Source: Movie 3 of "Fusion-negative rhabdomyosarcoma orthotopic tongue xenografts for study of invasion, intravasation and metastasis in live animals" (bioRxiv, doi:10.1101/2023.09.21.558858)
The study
The authors inject human fusion-negative rhabdomyosarcoma cells (RD line, a childhood muscle-lineage cancer) into the tongue of athymic nude mice, and follow the cells in live, anaesthetised animals by two-photon intravital microscopy.

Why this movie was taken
It is part of the imaging of tumour cells together with tongue vessels, here 3 days after injection of two million cells. RD cells carry cytosolic EGFP (green). Lymphatic vessels are red, labelled with an Alexa Fluor 594 anti-LYVE-1 antibody injected into the tongue near the tumour 20 min before imaging. Other tongue tissue is unlabelled in these two colours. Single panel; each frame is a maximum-intensity projection of a z-stack (2 µm steps), so depth is collapsed and overlap of colours alone does not show that a cell is inside a vessel. The printed clock (h:min:s) runs from 0 to about 31 min; the legend says about 24 min, and the reason for the difference is not known. The file has 70 frames, about 34 distinct. Printed scale bar 150 µm.

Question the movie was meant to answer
Where are the green cells relative to the red-labelled vessel, and does their position or shape change over the recording?

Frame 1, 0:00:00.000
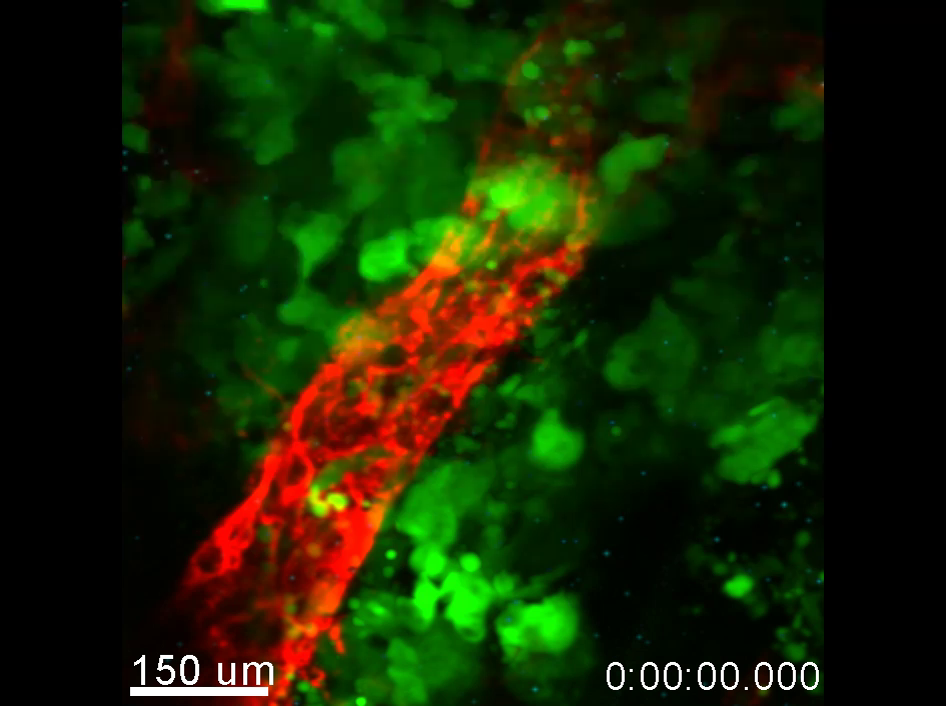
A lymphatic vessel runs through the tongue with rhabdomyosarcoma cells on both sides, three days after the graft. Initial lymphatics normally collect interstitial fluid, macromolecules and immune cells through a thin endothelium with loose, flap-like junctions and little basement membrane, so in many cancers they offer tumour cells an easy route to lymph nodes. LYVE-1, a hyaluronan receptor on lymphatic endothelium (also on some macrophages), outlines this wall as a tube with an apparent width of roughly 125–155 µm. Its staining is a mesh with dark gaps and fades toward one end; the gaps could be unstained endothelium, uneven antibody access or real openings.

The RD cells, filled with EGFP, are crowded but not a solid mass: some are rounded, others lobed or drawn out. Small bright spheres among them are probably blebs or debris from dying cells, though the athymic host could also have phagocytes carrying EGFP. Several RD cells abut the wall. Others overlap it: a large bright group where LYVE-1 is weak, and, farther along, a compact cluster of small round bodies beside a dim, elongated EGFP patch. These may lie inside, above or below the vessel; the projection cannot say. The recording now tests whether such cells crawl, deform, cross the wall or drift with lymph, or simply stay put.

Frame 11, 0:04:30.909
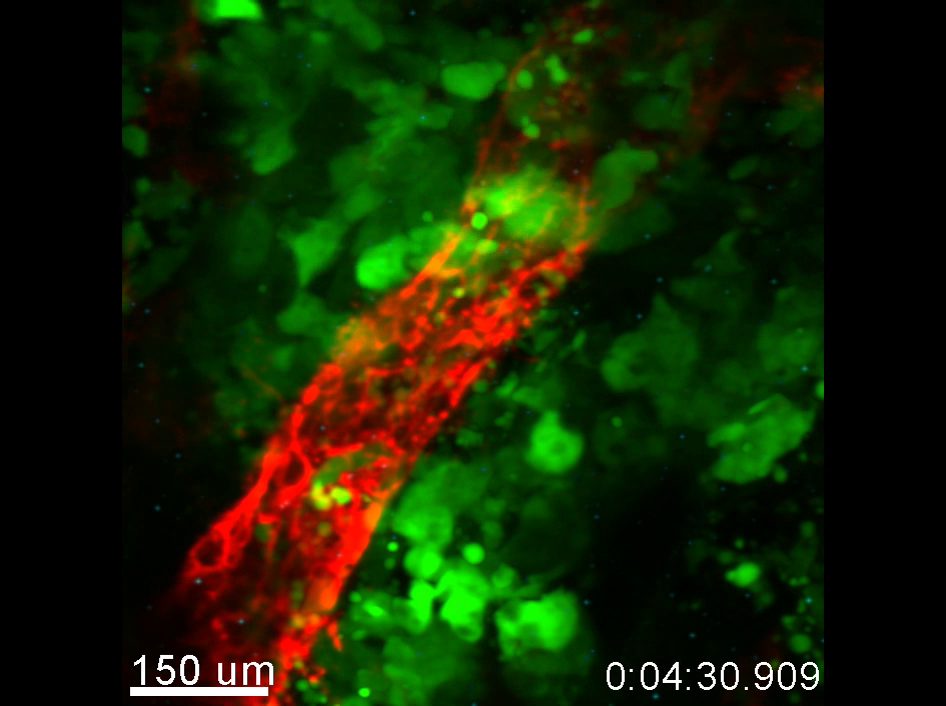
Small EGFP bodies move along the lymphatic vessel, mostly in one direction, while RD cells beside it share only slight tissue drift. Several leave the edge of the large overlapping group in turn: the first travels about 40–45 µm and slows near one wall, a second covers some 30 µm from about 2:15, and a sphere about 18 µm across is only just clear of the group. Smaller bodies, already over the strongly LYVE-1-positive part, keep pace at about 10 µm/min, and those over the faint end shift the same way. This suggests slow lymph drift, with the bodies probably in the lumen, but crawling on the wall or depth overlap remains possible. Whether they are whole cells or fragments is unclear.

One dim body, about 15 µm across and beyond the compact cluster, goes the other way, back toward it, at about 5 µm/min. Part of this is local tissue drift; the rest suits active crawling or a slow eddy behind the cluster, which barely moves.

Beside the faint end, a long EGFP cell reaches in from the field's edge by 2:15 and an oval cell lies some 50 µm farther in by 3:10. That exceeds usual tumour-cell crawling, so it was probably pushed through a narrow space or moved in from another depth.

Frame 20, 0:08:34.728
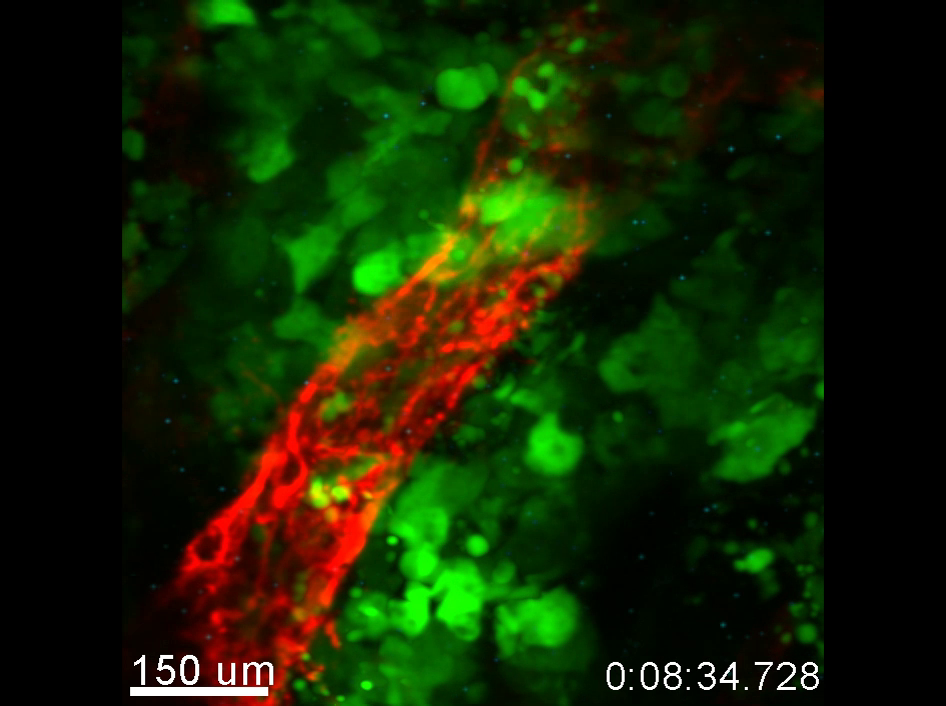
An RD cell beside the faint end appears to enter the lymphatic vessel as material inside it surges forward. This cell has lain against the wall, on the side opposite the oval cell, since the start. By 6:19 it pushes a lobe past a LYVE-1 strand; by 7:40 a bright round lobe lies on the vessel side, narrowed at the strand, with the rest still outside; by 8:34 both parts are gone. The waist and the handover of EGFP from outside to inside are what squeezing through the endothelium would look like, but sliding across at another depth is not excluded.

The small bodies near the large group advance only 10–25 µm between images until 6:19, the sphere turning drop-shaped and then flattened. By 7:40 they have left their places and a stretched body lies about 50 µm farther along; by 8:34 a dim patch appears roughly 150 µm beyond that. If this is the same material, lymph is carrying it far faster than tumour cells crawl, but the image spacing leaves identity uncertain. Bodies over the faint end shift about 40 µm the same way.

The dim body beyond the compact cluster still creeps upstream and reaches its edge. A thin stalk tipped with a bead stands out about 30 µm from the wall, perhaps a protrusion. The oval cell, the cluster and most neighbours stay put apart from slight drift.

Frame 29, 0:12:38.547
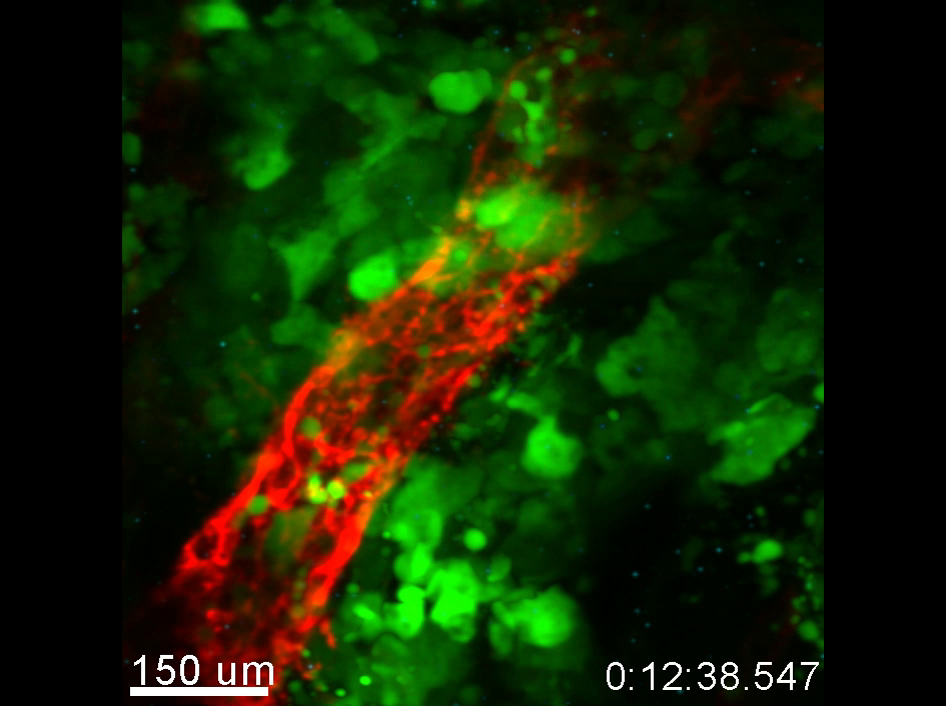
Lymph is probably carrying an RD cell, or a cell-sized fragment, along the lymphatic vessel. By 9:28 a dim EGFP-filled body roughly 95–100 µm long and 30 µm wide has appeared in mid-vessel, one image after a cell beside the faint end vanished at the wall; whether it is that cell is a guess. By 10:23 a similar body lies about 120 µm farther along, drawn out beside the compact cluster. If it is the same one, it moved at over 100 µm/min, well above usual tumour-cell crawling. It then slows steadily: about 50 µm more by 11:44, as it clears the cluster, and about 15 µm by 12:38, as it broadens and dims.

The elongation and slowing suggest squeezing past an obstruction, or a surge of lymph that is fading. The cluster stays put and probably narrows the path; a valve at the transverse LYVE-1 strands is only a guess. Staying between the LYVE-1 edges supports transport in the lumen, though depth is unresolved.

Smaller EGFP bodies settle by 9:28, one near a wall just upstream of the cluster and one beyond it; the first advances only about 2 µm/min, so it may be adherent or in slower flow. Over the faint end, a larger lobed body comes into view and creeps toward the large group. RD cells outside mostly keep their shape and position.

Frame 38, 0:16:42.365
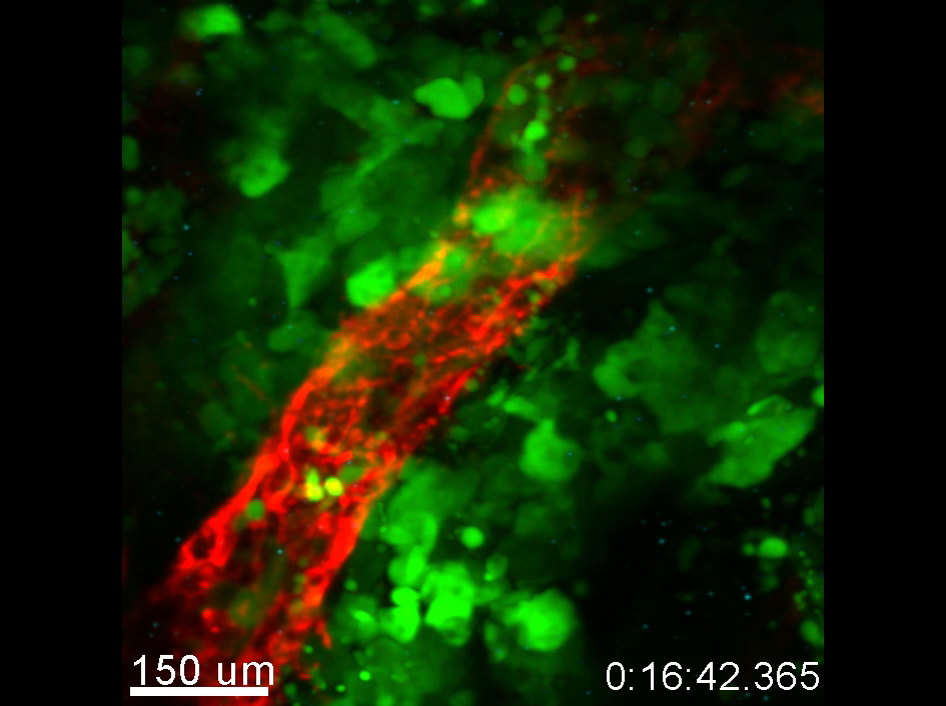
Lymph is probably still carrying small EGFP-filled bodies along the vessel, more slowly than during the earlier rush. A body roughly 10–15 µm across emerges at the edge of the large overlapping group by 13:33, then travels some 65–70 µm by 16:42, in steps that shorten from about 28 to 18 µm. At about 20–25 µm/min this still exceeds usual tumour-cell crawling, and it follows the same direction as the earlier bodies. Repeated departures from this edge suggest the group is shedding cells or fragments, or temporarily trapping material from upstream.

The dim body beyond the compact cluster also advances, mostly after 14:54, and becomes fainter, so it may be sinking deeper or spreading out. The cluster stays lodged or attached, and the small body resting just upstream of it only begins to move at the end. Over the faint end, a lobed EGFP body rounds up, as a detached or dying cell might, while trailing a dimmer tail toward the large group.

Most RD cells outside hold still, but the oval one beside the faint end becomes angular and shifts about 10 µm relative to its neighbours: perhaps slow active movement, or a change in depth.

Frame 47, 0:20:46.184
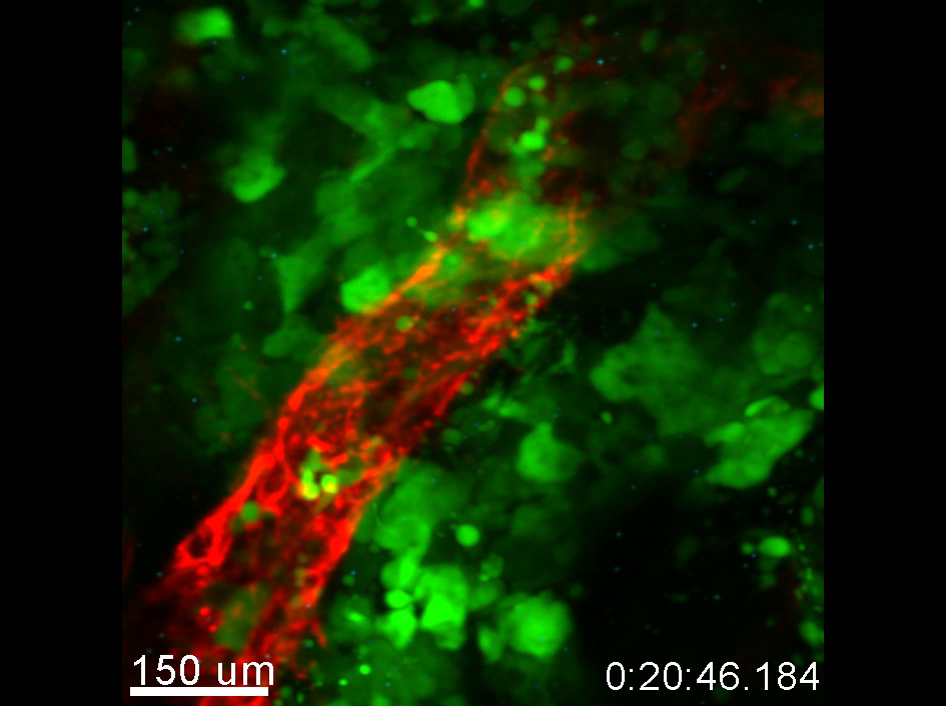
Two EGFP-filled bodies now advance in the lymphatic vessel, and one of them reaches the compact cluster. This is the body that had rested near one wall just upstream of the cluster, not the one that recently left the large group. It closes about 20–25 µm by 18:57 and settles against the cluster's upstream side, where it is still seen at 20:46. Its main step, about 16 µm in a minute, fits a nudge by lymph, although fast crawling could also do it; adhesion or a narrowed path could then be holding it. The larger dim body got past the cluster earlier.

The small body that left the large group creeps on into mid-vessel, covering about 55 µm in four minutes. At roughly 14 µm/min it has slowed, so weak lymph flow or contact with the endothelium is likely. Bodies over the faint end barely advance, and one there becomes lobed again, which argues against a simple one-way rounding up before detachment.

Just outside the wall, the bead and stalk that had dimmed brighten again between about 18:57 and 20:46, now as two tiny EGFP bodies joined by a thin thread. They could be a cell protrusion, a stretched fragment or a phagocyte carrying EGFP; crossing of the endothelium is not shown. Most RD cells outside shift only with slight shared tissue drift.

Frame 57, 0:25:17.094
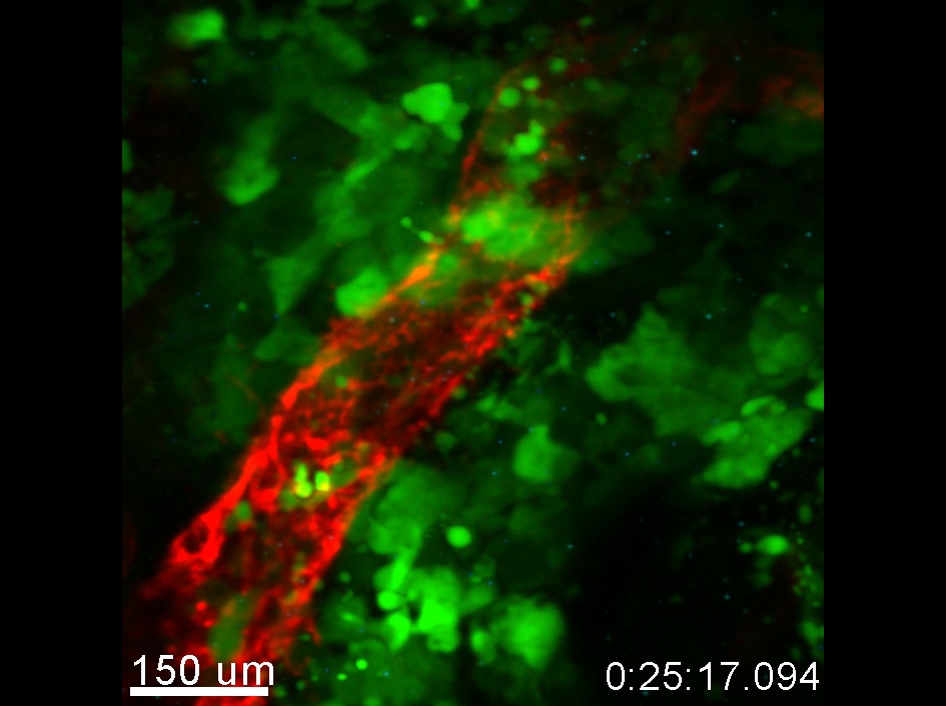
Lymph is probably still carrying a small EGFP-filled body down the vessel, at an uneven pace. The body creeping in mid-vessel speeds up after 20:46 and covers roughly 70 µm by 23:01, about 30 µm/min on average and faster than usual tumour-cell crawling; about 45 µm of this comes in the last step alone. It reaches one side of the vessel and slows to roughly 10–15 µm/min, as expected if it entered slower flow near the wall or touched the endothelium.

The body that had settled on the compact cluster was not clearly captured: by 22:07 it no longer stands out on the upstream side, and a dim EGFP patch shows on the downstream flank from about 23:01. It may have slipped past, merged or changed depth. The two brightest bodies of the cluster stay lodged.

Outside, the thread-linked pair persists without crossing the wall. The oval RD cell beside the faint end grows lobed, perhaps by slow protrusion; most others keep their shape and share a slight drift.

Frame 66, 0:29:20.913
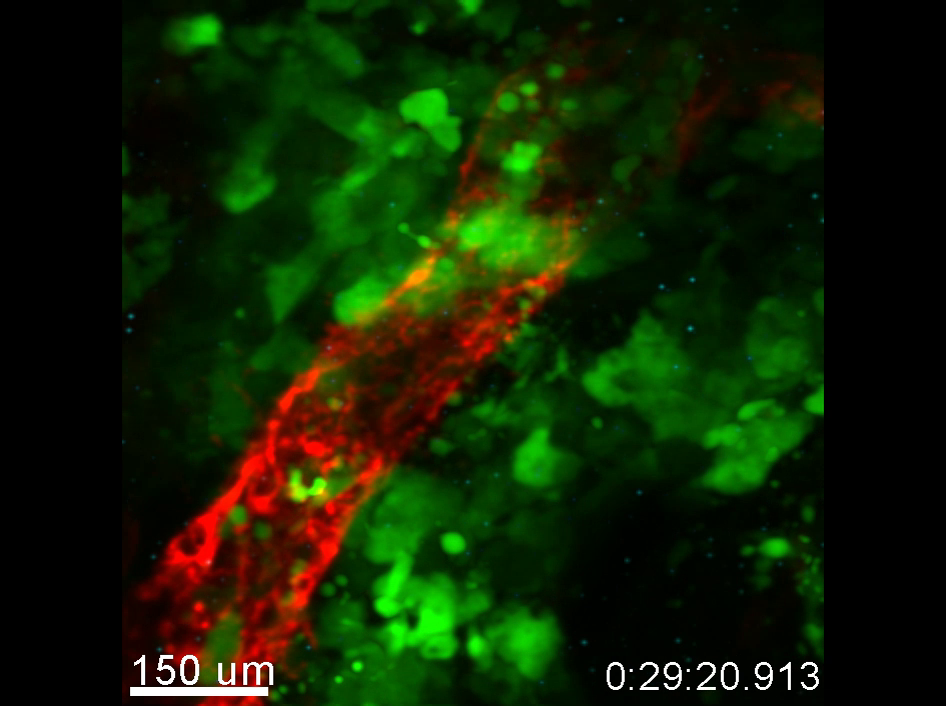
Lymph probably still carries EGFP-filled material past the compact cluster, but slowly. The dim patch on the cluster's downstream flank advances about 10 µm by 26:11 and 17 µm more by 27:05, when it stands free of the cluster. It creeps on as a separate roundish body, ending roughly 40–45 µm from its start. This favours slipping past over lasting capture, though a change in depth is possible.

The small body near one wall advances only 15–25 µm in four minutes and dims. That pace no longer exceeds active crawling, so slow near-wall flow, adhesion or migration could explain it.

The cluster's two brightest bodies stay lodged but become angular and seem to join into a U, perhaps living cells changing shape or fragments pressed together; overlap could mimic this.

Over the faint end, a lobed body becomes more compact and edges along, and a dim oval body comes into view. Outside, RD cells mostly share a slight tissue drift, and the thread-linked pair still does not cross the wall.

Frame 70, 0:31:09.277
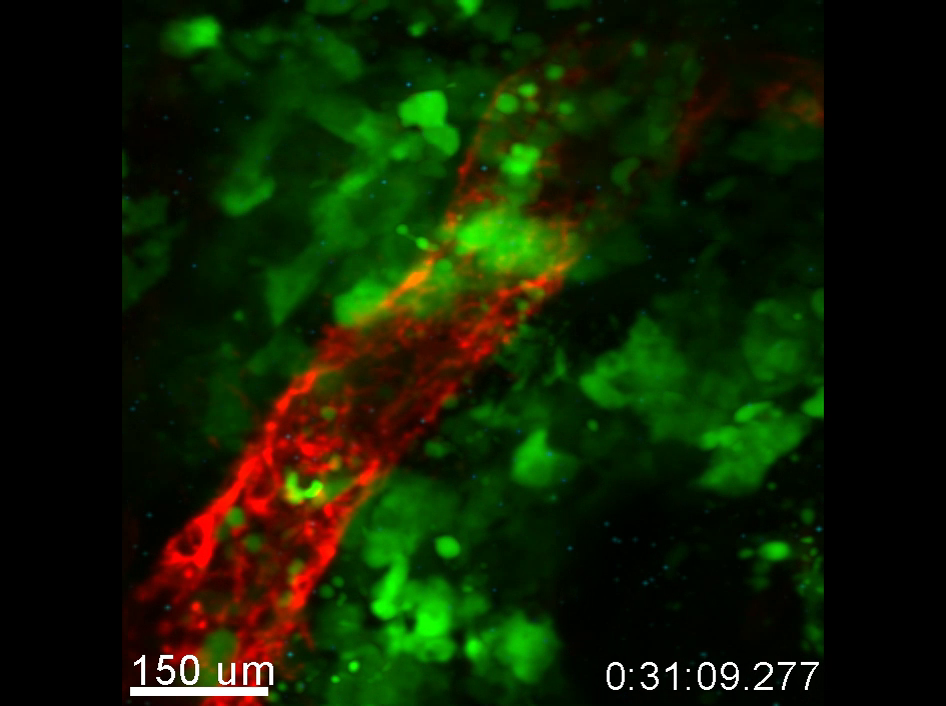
Little changes in these last two minutes: the bodies still moving in the lymphatic vessel creep onward, with no further rush. The small body near one wall advances roughly 5–10 µm relative to its surroundings, and the round body beyond the compact cluster about 12 µm. That pace suits weak lymph flow or contact with the endothelium, but no longer excludes active crawling. Farther along, the larger dim body moves a little the same way and becomes more compact, perhaps relaxing from a stretched shape or changing depth.

The cluster keeps its U shape and stays lodged. Bodies over the faint end and the large overlapping group barely move, and the thread-linked pair remains outside the wall.

Across the recording, the mostly shared direction and the fast episodes support intermittent carriage of RD cells or fragments by lymph. One small body that crept upstream toward the cluster early on shows that not all movement followed the flow. Most RD cells outside kept their places relative to neighbours, though the tissue as a whole drifted by some 25–60 µm. One cell beside the faint end may have passed through the wall before 8:34, but the projection cannot prove it, so how this material entered, and whether it is alive, stays open.

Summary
Lymph probably carries EGFP-filled RD cells or fragments along a LYVE-1-positive lymphatic vessel, while most RD cells outside keep their places apart from shared tissue drift of some 25–60 µm. In other tissues, lymph is driven by fluid uptake, tissue compression and, in collecting vessels, pumping. What drives it here is not shown. Up to 6:19, small bodies leave the edge of the large overlapping group and move slowly toward the strongly stained part. Between 6:19 and 10:23 the flow seems to surge, as an RD cell beside the faint end disappears at the wall. From 9:28 to 11:44 a body nearly 100 µm long passes the compact cluster, with an apparent speed above 100 µm/min if frames were matched correctly. A single small body, released by 13:33, then moves at about 22 µm/min, slows to 14, quickens to about 30 (20:46–23:01) and ends at a pace active crawling could also explain. The cluster remains lodged and becomes U-shaped by 29:20. If the recording really lasted 24 min, all speeds would be about 30% higher. New images come only about once a minute, so pauses shorter than that cannot be seen.

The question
The movie answers this partly. RD cells lie on both sides of the vessel, some touching its wall; others overlap it in the large group, the compact cluster and several smaller bodies (0:00). Position changes clearly for the overlapping bodies: nearly all move one way between the LYVE-1 edges, as 8:34, 16:42, 25:17 and 31:09 show, with the fastest steps between 7:40 and 10:23. One dim body instead creeps about 40 µm back toward the cluster up to 8:34, some 25–30 µm of it relative to nearby tissue. Shape changes too: bodies stretch and become compact, and the cluster turns U-shaped. Most outside cells show little beyond shared drift; exceptions are the cell that disappears at the wall and an oval cell that becomes angular and lobed. Transport in the lumen is likely, but the projection cannot prove it, and the one possible crossing of the endothelium is not proven either.

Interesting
1. An RD cell beside the faint end, present from 0:00, pushes a lobe past the LYVE-1 strand by 6:19, is narrowed at the strand at 7:40, and is gone by 8:34. EGFP falls outside as it rises briefly on the vessel side, and the large dim body appears in mid-vessel one image later. It could have squeezed in and been swept away, or only changed depth; confidence is low to moderate. Faster imaging in three dimensions with labelled endothelial junctions would tell.

2. The compact cluster may be a partial plug, perhaps at a valve or an adhesive patch. It stays put while others slow, stall and pass. Dendritic cells and T cells also arrest or cluster inside lymphatic capillaries of inflamed mouse skin (PMC6440485), so adhesion alone could hold it. I am moderately sure that it is held, but unsure by what. Depth-resolved imaging with a tracer in the lymph and valve staining (for example integrin α9) would test this, and would show whether the body moving upstream was crawling or caught in an eddy.

3. The large overlapping group may shed bodies into lymph, since several emerge at its edge. It could equally slow material arriving from upstream, as bodies over the faint end move into it. My confidence is low to moderate. Photoconverting only this group would show its output, and nuclear and death markers would separate living cells from fragments.

